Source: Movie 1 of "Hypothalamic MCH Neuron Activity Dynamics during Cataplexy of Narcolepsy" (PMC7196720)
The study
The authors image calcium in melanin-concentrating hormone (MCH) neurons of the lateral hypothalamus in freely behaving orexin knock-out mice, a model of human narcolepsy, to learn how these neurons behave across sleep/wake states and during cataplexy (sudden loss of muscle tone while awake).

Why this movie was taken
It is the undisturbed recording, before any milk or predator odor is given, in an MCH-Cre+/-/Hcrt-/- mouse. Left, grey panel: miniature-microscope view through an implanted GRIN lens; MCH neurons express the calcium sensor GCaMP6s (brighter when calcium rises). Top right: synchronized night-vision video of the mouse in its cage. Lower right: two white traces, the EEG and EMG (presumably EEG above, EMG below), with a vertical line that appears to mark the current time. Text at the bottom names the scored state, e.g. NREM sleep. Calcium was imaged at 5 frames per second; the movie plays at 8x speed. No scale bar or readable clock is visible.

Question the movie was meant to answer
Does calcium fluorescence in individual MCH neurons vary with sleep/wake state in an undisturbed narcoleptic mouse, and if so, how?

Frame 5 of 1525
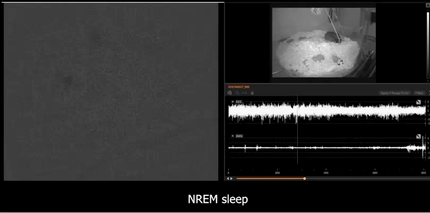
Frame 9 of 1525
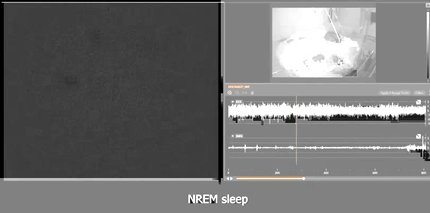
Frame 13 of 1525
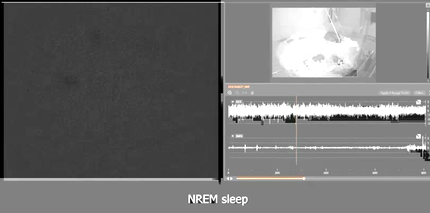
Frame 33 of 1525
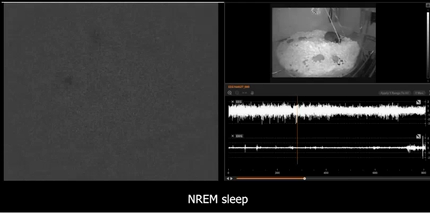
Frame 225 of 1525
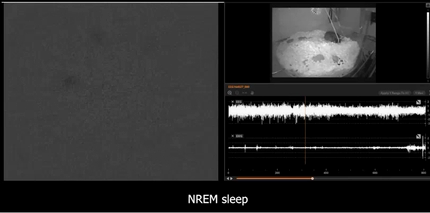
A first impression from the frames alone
The two sources that sit below baseline in NREM are also REM partners, suggesting two MCH response classes. Seen: dark patches in NREM lie at or beside only two of the followed sources, the upper lobe of the elongated source and the broad cell. These two are often lit together in REM (698, 741, 997, 1044, 1061, 1087). The outer and lowest cells show no dark patch, flicker in NREM (351, 481, 568, 581), and often share REM frames with the compact cell (871, 914, 917). The groups overlap: the compact cell joins at 997 and the broad cell is alone at 1321. Inference: one class may be strongly REM-tuned with a low NREM floor, and the other may need less drive and be more tolerant of state. Established: MCH neurons are heterogeneous in markers and projections. Alternative: a normalized baseline makes any cell with a large REM signal look dark in NREM.

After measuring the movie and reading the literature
Dark sleep cells probably reflect baseline choice
Two of 13 MCH signal sources look darker than background in non-REM sleep, but they look about as dark at the end of REM and on waking, which fits a too-high baseline rather than a special class of neuron.

The decisive test cannot be run: the movie contains normalized images, not raw fluorescence or the F0 frame. What follows rests on when and where the darkness appears.

Seen. Of 13 sources, 2 are strongly dark in NREM: the upper lobe of the elongated source and the broad source, both about 10 standard deviations below background discs and centred on the cells. Outer and lowest sources flicker in NREM, as the first reader said.

For 2 of 2 dark sources the darkness is not confined to NREM. It is present in late REM and after the REM label ends, and waking values fall in the middle of equal-length NREM windows. Two measurements soften this: both sources are less dark in a REM pause at frames 930-955, and the broad source is about 1.4 grey levels less dark in late REM than in NREM. The waking sample is only 15 frames.

In the other two movies, from one other mouse, dark spots lie at cell positions in cataplexy (4 of 6 and 5 of 5 positions) and in late waking (3 of 6 and 5 of 5). Figure 2D-E plots traces that stay below zero through waking. The Methods give a sufficient reason: F0 is the average frame, so a cell that is bright at other times looks dark when silent.

That cause is inferred. Depth is not predicted by REM brightness in this clip (rho -0.20), the better correlation disappears without the two dark sources, and one cell in Movie 2 becomes dark over minutes. F0 from a longer recording, or slow change in resting fluorescence, could explain these; neither was tested.

The two-class reading needs floor groups and REM partner groups to agree. They do not. The upper lobe is closer to two sources without a strong floor (r 0.83, 0.69) than to the broad source (0.56); the broad source is closest to the undarkened lower lobe (0.73). Upper and broad share 2 bouts, and the third broad bout is solitary. In NREM the upper lobe follows the outer source. With one REM episode, partner groups cannot be established either way.

The nearest other paper opened reports mixed state preference in MCH cells, drifting across sessions. Two earlier imaging papers could not be opened.

Verdict: dark patches and partial pairing confirmed; NREM-specific floor and two classes not supported; baseline effect most likely (about 80%). No new biology remains, apart from 3 sources active together in NREM before one REM episode, which has no control.

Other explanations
1. Two response classes (about 5%). For: the 2 deepest floors share 2 REM bouts. Against: same darkness after waking; partners mostly without a strong floor; the 3- and 4-group REM clusterings put dark upper and broad with undarkened lower, right and (131,133); NREM activity in the upper lobe. Needs many bouts; this movie has one REM episode.
2. Slow change of resting fluorescence (bleaching, focus, tonic calcium), alone or added to the offset (about 30% as contributor, 12% alone). For: poor prediction by brightness; falling floor in Movie 2. Against: little change within Movie 1.
3. NREM-specific suppression (about 3%). For: broad is a little darker in NREM than late REM. Against: wake values lie inside the NREM range for both.
4. Filter halo (under 5%). Dark rings surround bright cells, but the NREM patches are centred on cells with no lit neighbour.
5. Upper-broad pairing by chance or optical spill (about 25%): only 2 joint bouts.

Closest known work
PMC7196720 (source, opened): same data and average-frame F0; classes by state only.
PMC13519010 (opened by passages): nearest other paper opened. LH-MCH single cells: 40.5% maximal in REM, 36.5% in wake, 7.5% in NREM, raised event frequency at transitions, state preference drifting between sessions. Same: heterogeneous MCH cells. Differs: does not, in the passages read, use negative floors or pairs.
PMC8019792 (review, opened by passages): conflicting reports on whether REM- and wake-active MCH cells overlap.
PMC6670248 and PMC7378274: tried, not in the open collection, so not compared.
Left as new: no biological finding; only the caution that dark cells in these movies should not be read as NREM suppression.

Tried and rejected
Spatial noise as cause of the two patches (z about -10). Misregistration (within 3 px). Clip brightness as sole predictor of depth. Floor groups equal to partner groups. Global brightness as the cause of NREM co-activity: the field median was subtracted and discrete spots remain, though background pixels correlate mildly (median 0.18). Display fade, frames 7-28, excluded. My earlier wording that the floor returns "unchanged" in quiet REM was dropped after a check. NREM-only F0 zeroes each floor by definition, so it was not used as evidence.

